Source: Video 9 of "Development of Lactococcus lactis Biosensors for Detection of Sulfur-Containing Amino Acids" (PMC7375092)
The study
The authors build Lactococcus lactis strains that report methionine or cysteine. The methionine biosensor, WTmet, cannot make methionine and lacks the Opp and DtpT peptide transporters, so its growth depends on free methionine. It is grown beside other strains to test whether they secrete methionine.

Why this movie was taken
It belongs to a set comparing the wild type with codY and rel deletion mutants as partners. Here the partner is wild-type MG1363 carrying plasmid pNZ521 (PrtP+), whose proteinase lets it grow on casein. WTmet cells express GFP constitutively (green); partner cells have no GFP (dark). Washed cells of both strains were mixed and spotted on a thin solid layer of medium with casein and all amino acids except methionine, at 30°C. Single panel, overlay of bright-field and GFP fluorescence. Scale bar 15 µm. There are 145 frames; frame interval and total duration are not given.

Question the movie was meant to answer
How do the numbers of green biosensor cells and dark partner cells change over time when they share this medium?

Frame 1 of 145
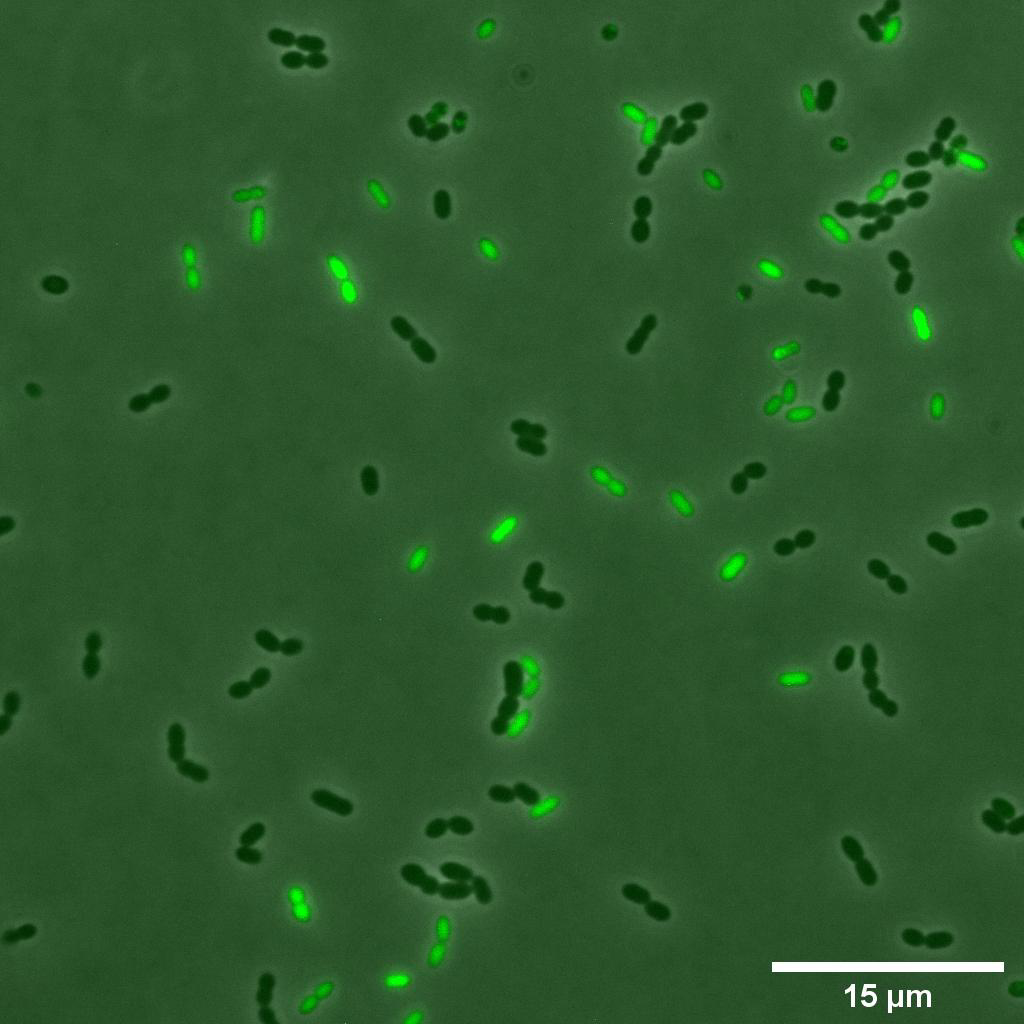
Two strains of Lactococcus lactis share this thin layer, and their link is methionine. The dark partner, MG1363 with PrtP, carries a cell-envelope proteinase that cuts casein into peptides. From other work, lactococci import such peptides mainly through Opp and DtpT, and intracellular peptidases break them down to amino acids, some of which can leak or be exported. WTmet cannot make methionine and lacks both transporters, so peptides around it are useless; it needs free methionine. Its GFP is constitutive, marking identity rather than sensing methionine, so the readout is how many labelled cells arise. The experiment therefore asks whether the wild-type partner releases enough methionine to feed its neighbour.

At the start the population is sparse, with single cells, pairs and a few short chains, and no microcolonies yet. Partner cells outnumber WTmet roughly two to one. Several cells of both strains are constricted at midcell or still joined as pairs, the usual result of division in one plane with delayed separation, probably from growth before washing. Some WTmet cells touch partners while others sit several micrometres away, so released methionine would have to diffuse to them. WTmet brightness varies, and a few rounded cells with faint, patchy GFP may be damaged. One frame cannot show growth.

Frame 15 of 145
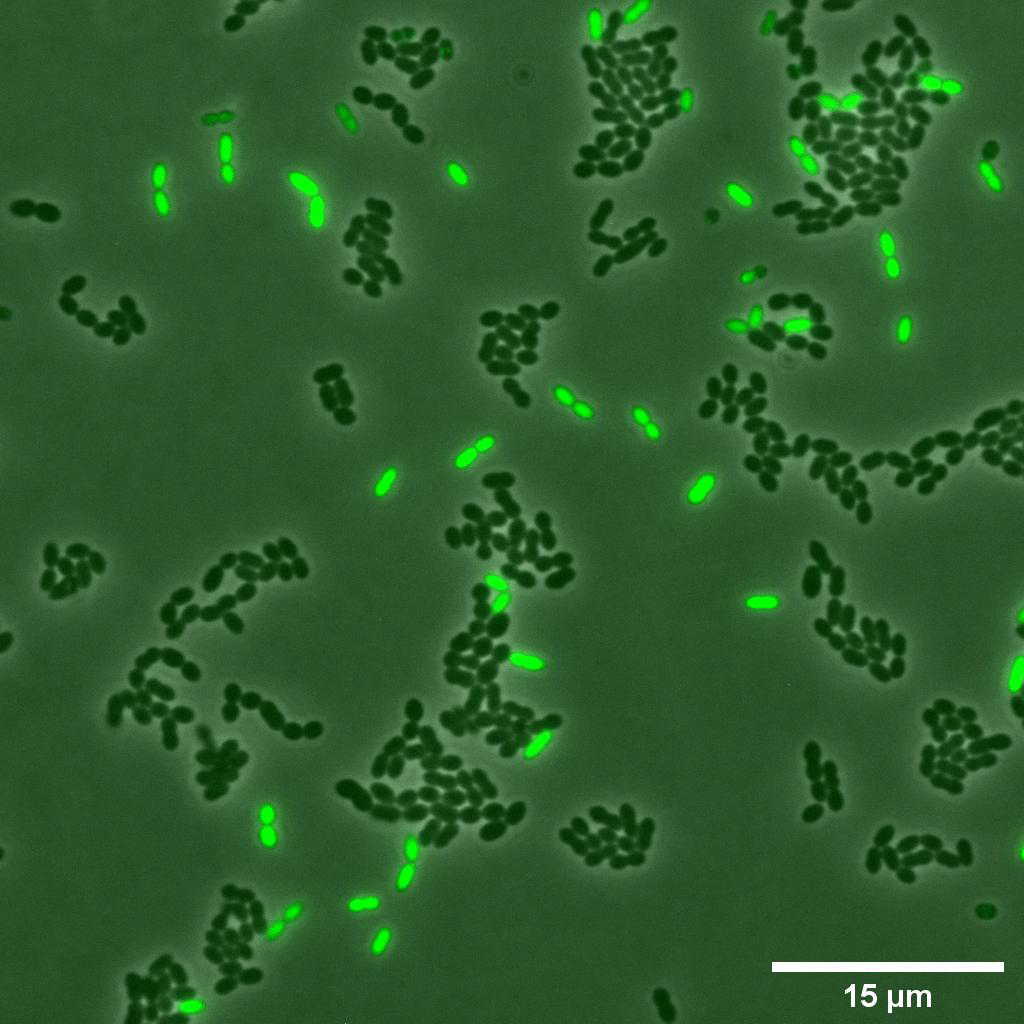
The partner is now in active growth while WTmet has barely multiplied, so little usable methionine seems to have reached the biosensor so far. MG1363 pairs and short chains have become branching chains and packed microcolonies, many of 8 to 20 cells; its cells in view rise about fourfold, or two doublings, while labelled cells rise only about a tenth. Lag varies, since one isolated partner cell has only become a pair. Because MG1363 has been described as a methionine auxotroph (PMC7058034), its growth without free methionine fits feeding on casein peptides, although no proteinase-free partner is shown here.

WTmet cells have mostly enlarged, by roughly a fifth in area, and several singles have constricted into pairs, but none has founded a microcolony. They probably finished divisions already under way, using internal or carried-over methionine; a trickle from the partner is also possible. Those touching partner colonies show no clear advantage over isolated ones. Many WTmet cells have brightened, probably because GFP keeps maturing or accumulating with little dilution by division, so brightness is not a methionine signal.

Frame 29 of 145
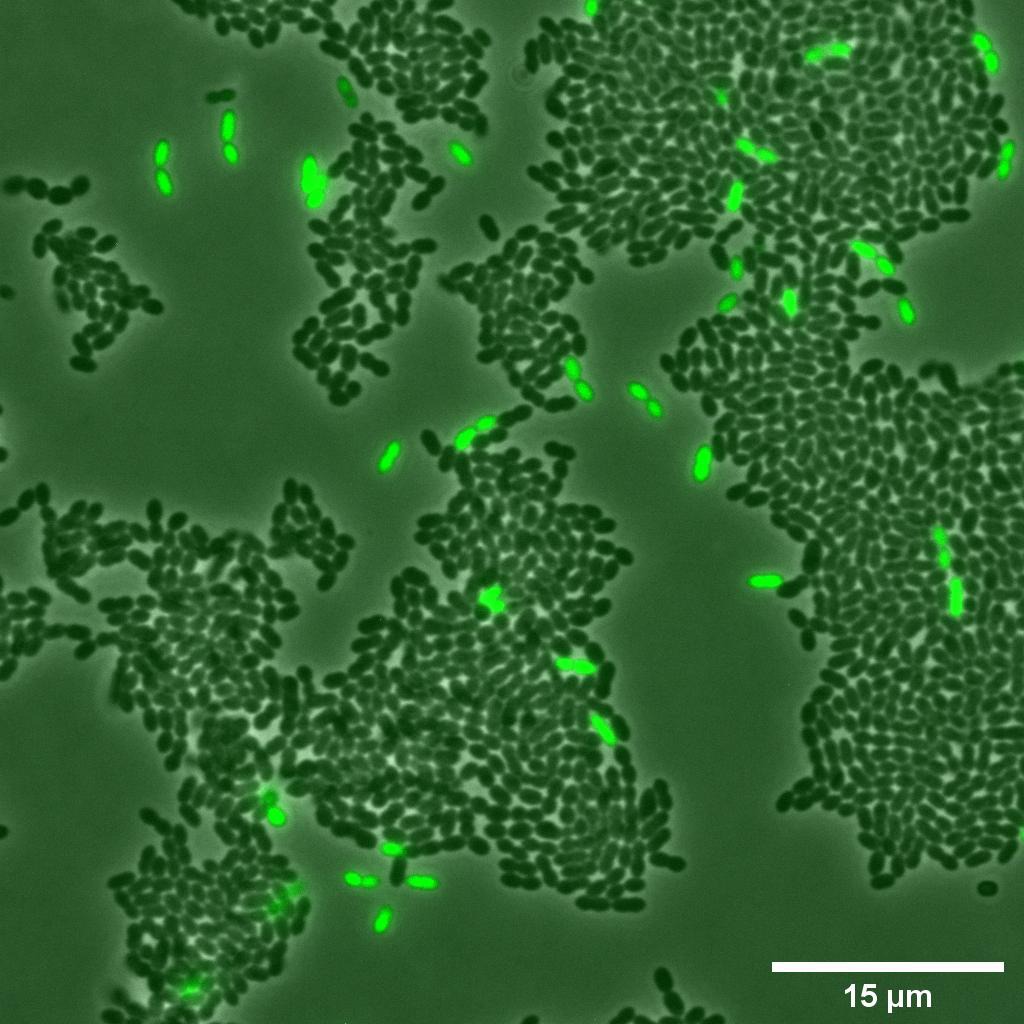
MG1363 keeps multiplying while WTmet has all but stopped, so the partner's much larger population is still not supplying enough usable methionine for sustained biosensor growth. Partner cells in view have risen nearly fourfold again, to well over a thousand. A separate nine-cell partner colony has grown to about thirty cells, not far short of two doublings, and neighbouring colonies have merged into packed sheets.

Most traceable WTmet cells remain the same singles or pairs. One bent pair has become a compact cluster, with folding and perhaps one division. WTmet cells wholly enclosed by partners also founded no microcolony, which makes diffusion distance a poor explanation. The partner probably retains or recaptures most of its methionine. General unfitness of WTmet is less likely, because in the companion movies with codY or rel mutant partners WTmet cells do build colonies.

Partner growth pushes WTmet cells aside, turns them and embeds them. Blurred GFP in the densest lower colony suggests cells are being overgrown or lifted into a second layer. One dim WTmet pair has nearly lost GFP while its neighbours stay bright, suggesting leakage from damaged cells rather than general bleaching.

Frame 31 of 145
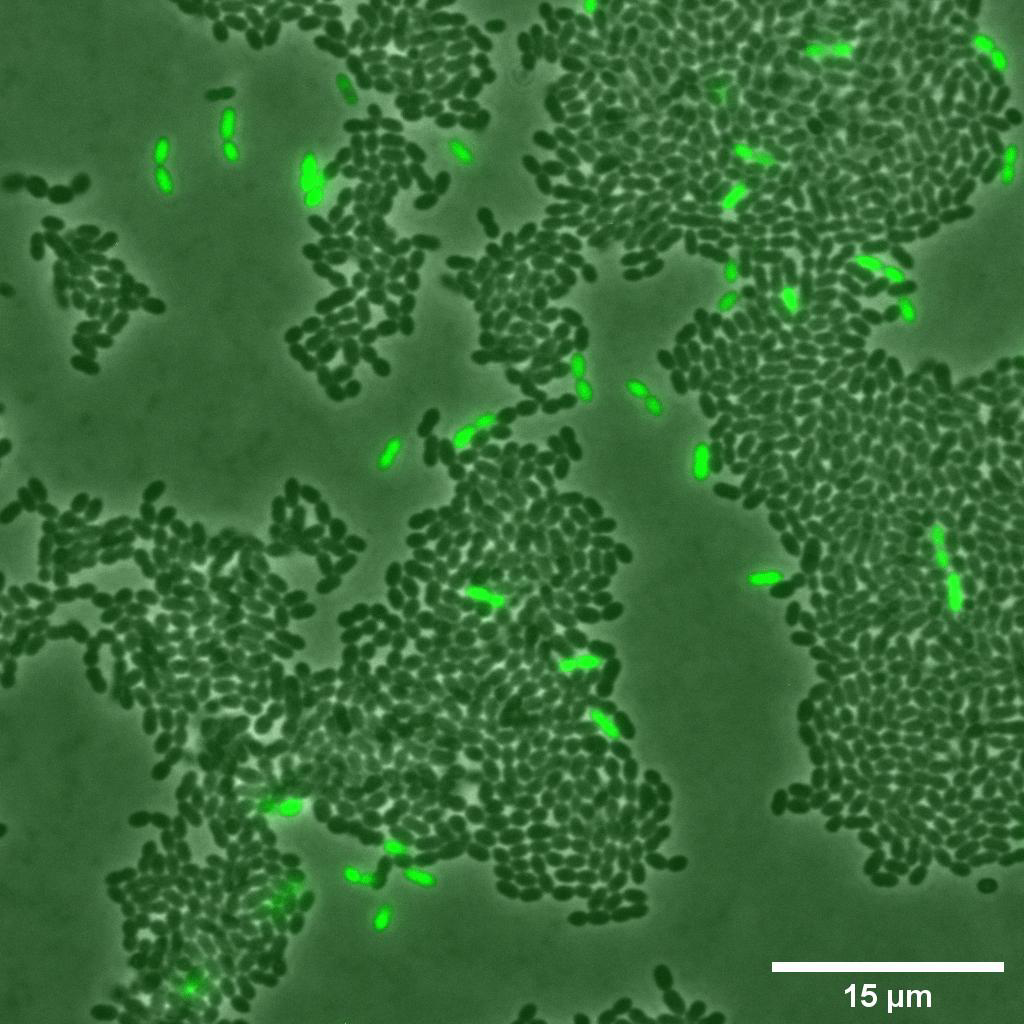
MG1363 continues to grow and divide, while WTmet adds no clearly new cells, so the biosensor still shows no growth response to its partner. Partner colonies creep outward and their edge chains bow into arches and loops, as expected when daughters stay joined and elongation pushes against crowded neighbours.

That pushing explains most WTmet changes. A bunched WTmet group inside the central colony straightens into what looks like a pair, so its compact shape came from folding or tilting rather than extra divisions. At the junction of two lower colonies, another WTmet cell swings by nearly a right angle. Below the central colony, a WTmet cell tilts as an adjacent partner pair shifts, while isolated WTmet pairs hardly move.

In the large upper colony, one small WTmet cell blurs and dims while nearby labelled cells stay sharp, probably because it is being lifted or overgrown; GFP leakage is possible. Losing such cells from focus could make WTmet counts too low.

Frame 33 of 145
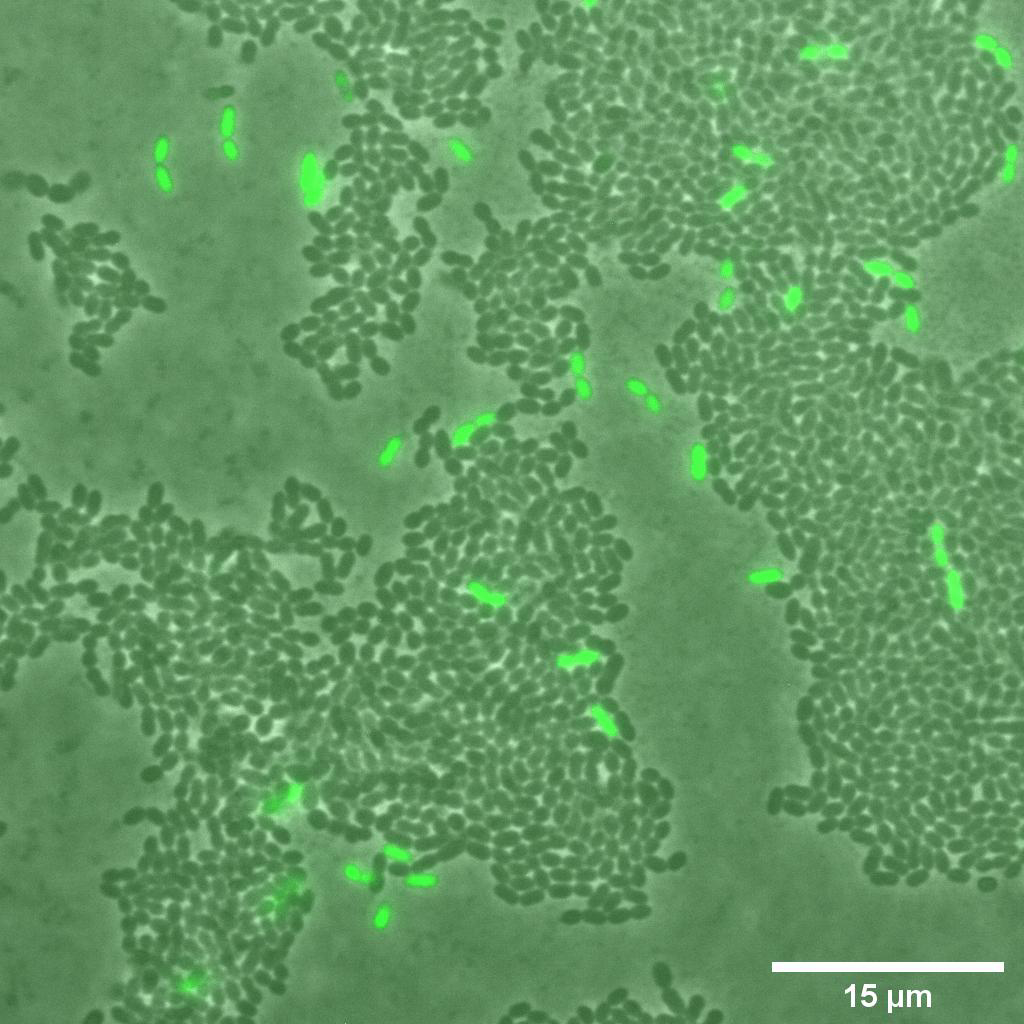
MG1363 still adds biomass and closes space between its colonies, but its movement is clearly slowing, while WTmet gains no clear new cell, so free methionine still appears too scarce to support biosensor division. Partner cells fill the notch between the left and central colonies and a small gap inside the central one.

The open medium brightens steeply and turns granular, and cells everywhere lose contrast. This is probably not a change inside the cells: lactic acid may be coagulating the casein, which in acidified milk aggregates as pH nears 4.6 (PMC10048486), and the aggregates would scatter light. Companion casein movies with the dense partners SK11 and the rel mutant show a similar brightening, whereas the sparser codY co-culture and a casein-free movie do not. pH is not measured here.

WTmet cells again move passively. The cell at the junction of the two lower colonies keeps turning and its GFP spreads into a blur, probably as crowding tilts it out of the focal plane. Below the central colony, a lengthening partner chain wedges among the scattered WTmet cells and turns one of them. The very bright WTmet group beside the upper strand draws into a compact oval, more likely its cells sliding alongside or over one another than dividing. WTmet cells away from colonies stay almost unchanged, consistent with growth arrest.

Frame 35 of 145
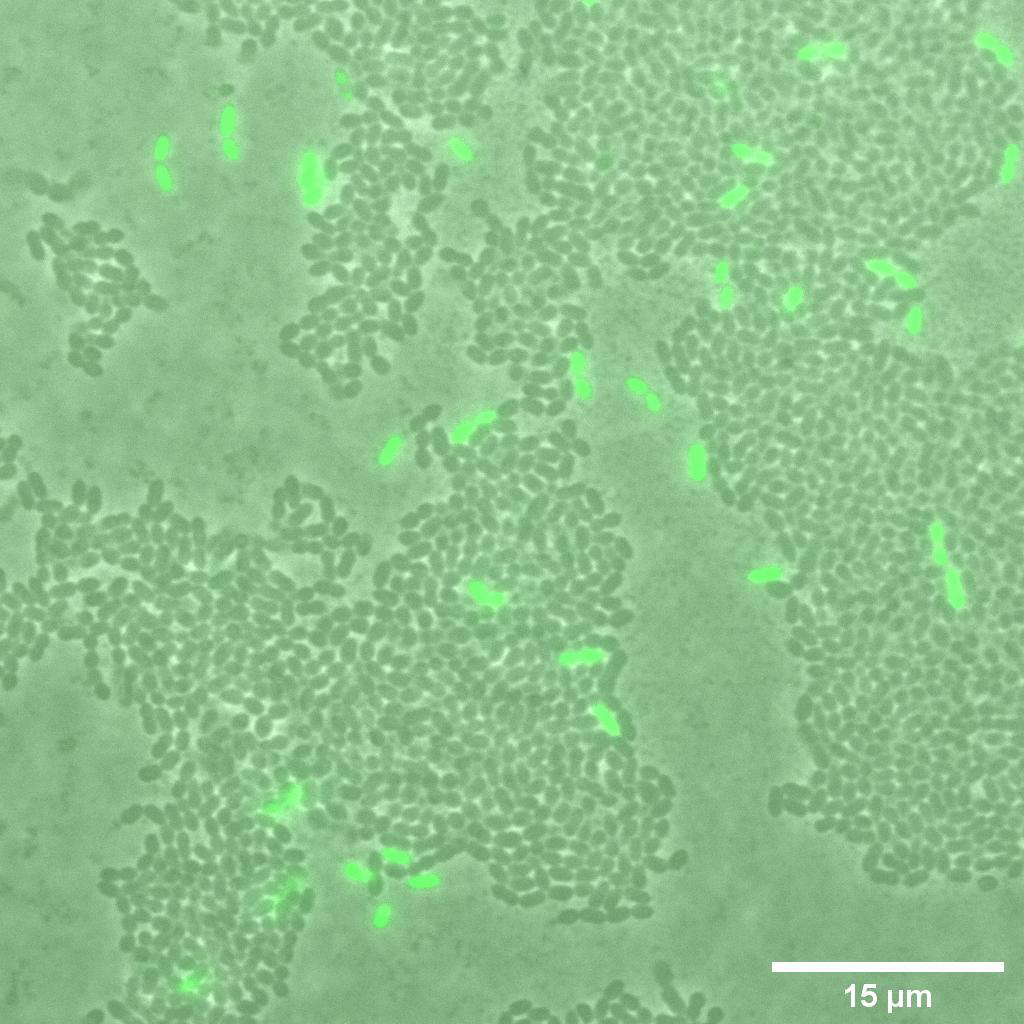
MG1363 comes almost to rest over this short interval, and WTmet again gains no clear new cell, so there is still no sign of enough free methionine to restart biosensor division. Partner movement falls to a small fraction of what it was a few frames earlier, even where colonies face open medium, so more than crowding is braking growth. The medium brightens over the same frames; if that is casein coagulating in acid, acidification is the likeliest brake, since acid and protonated lactic acid slow lactococcal growth (PMC3700934). WTmet pairs and singles in open spaces and at colony margins keep their number and almost their positions, as expected of arrested cells.

The clearest movement is passive: where the two large right-hand colonies close together, the upper cell of a trapped WTmet pair is nudged sideways so the pair tilts, probably by the last elongation of partners around it. In the overgrown lower colony, WTmet GFP stays blurred.

The dim WTmet pair beside the upper WTmet cells, which had already nearly lost its GFP, now changes unevenly: one cell loses most of its outline while its sister stays dark and sharp. That cell is probably lysing, which fits earlier leakage, though loss of contrast in the bright medium contributes. Because the bright medium leaves little display range above it, WTmet cells look paler or wider without proof of lower GFP or growth.

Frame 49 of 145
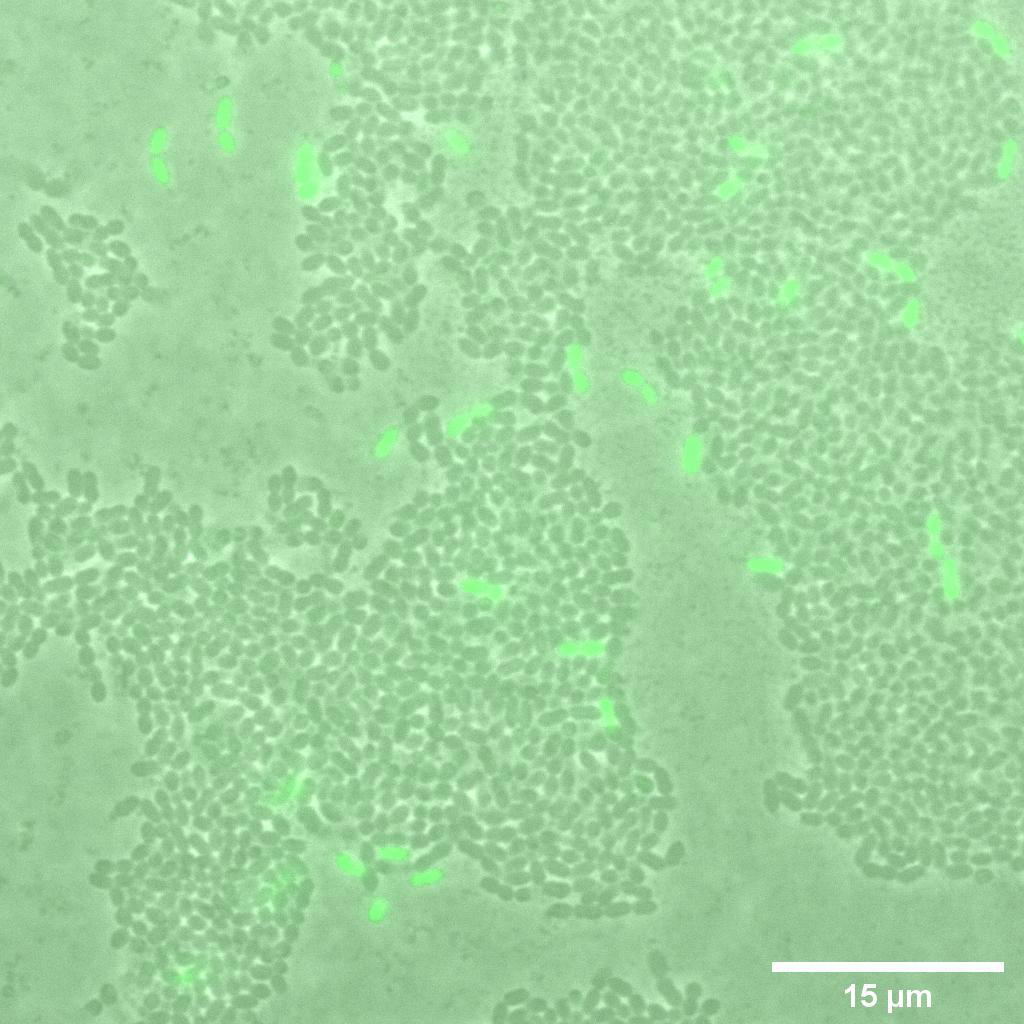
MG1363 has stopped expanding, so the partner now joins WTmet in arrest. The stop comes at the start of this interval: after a last trace of movement in the first few frames, cells hold still. Between frames 15 and 29 a separate partner colony made almost two doublings; over this similar span that same colony keeps about the same number of cells and outline, and the large sheets barely advance. Because this small colony has free space all round, crowding alone cannot explain the arrest. A shared limit is more likely. Growth stopped across the field just as the medium became bright and granular, so lactic acid, coagulating the casein, is the leading candidate; exhaustion of sugar or an amino acid remains possible, and none is measured here.

WTmet gains no clear new cell. Small movements occur: a WTmet cell at the central colony's right margin turns upright, and a bent WTmet pair inside it straightens, so the last partner growth or relaxation still shifts cells.

WTmet's arrest came while MG1363 was still dividing, which fits methionine shortage. From here, absent WTmet growth says less about methionine, because general conditions may restrain both strains. GFP contrast falls mainly as the background brightens and bright cells reach the display ceiling, so reporter loss cannot be inferred.

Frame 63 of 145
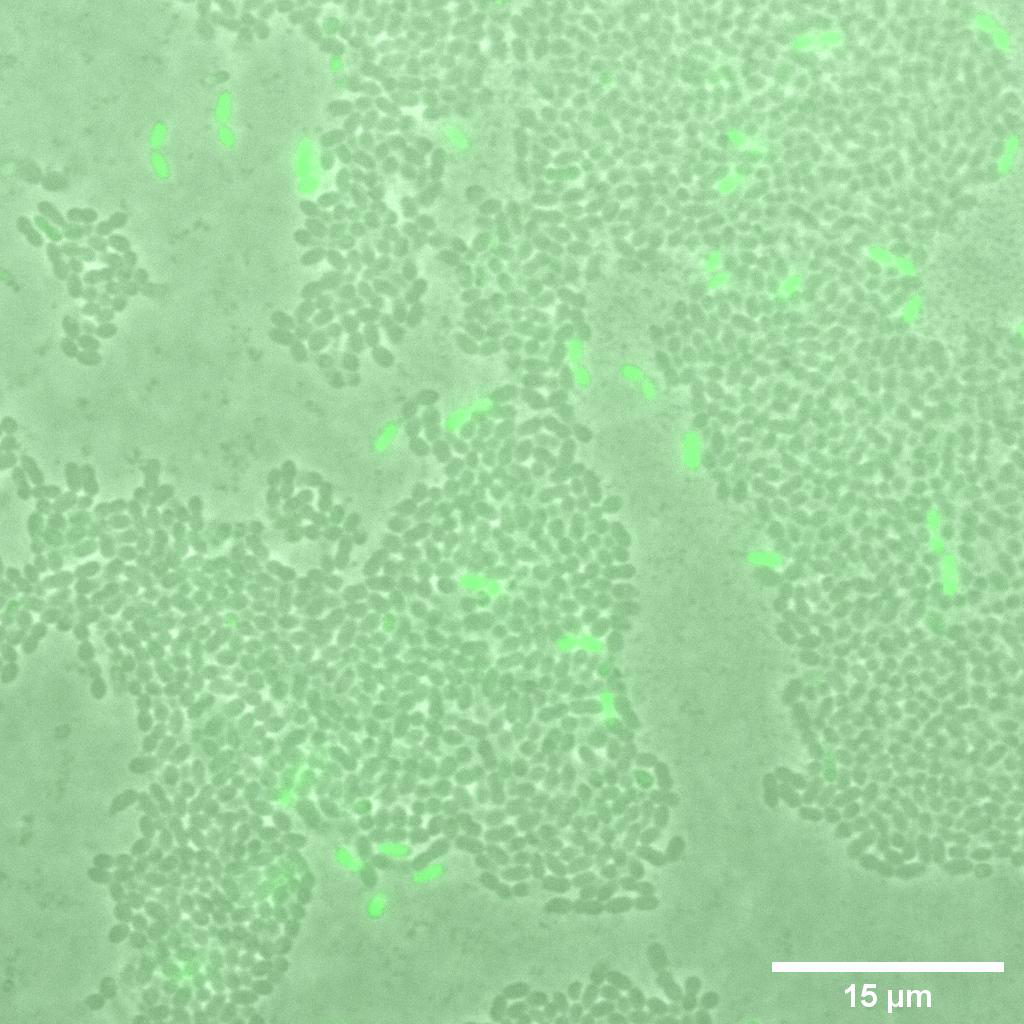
Both strains are at standstill. The separate partner colony keeps its cells and open outline, and the large MG1363 sheets hold their margins, so the arrest is sustained. WTmet gains no clear new bright cell. At the junction of the lower colonies, one WTmet cell's blurred GFP stretches slightly along the cell, and an embedded pair near the central colony's right margin bends a little, probably from residual pushing or relaxation.

What is new is faint green fluorescence in scattered single cells among the partners, including one in that separate colony and several in the central and right-hand sheets. The first light up within a few frames of the start of the interval and others follow one by one; most switch on abruptly and then begin to dim. Partners carry no GFP, so these are unlikely to be newborn WTmet. Autofluorescence is more plausible, perhaps as stressed cells change redox state or begin to die; in E. coli, bactericidal stress raises flavin-linked green autofluorescence (PMC6092379). Uptake of leaked GFP seems less likely. No viability marker tests this. These dim cells should not be counted as biosensor growth.

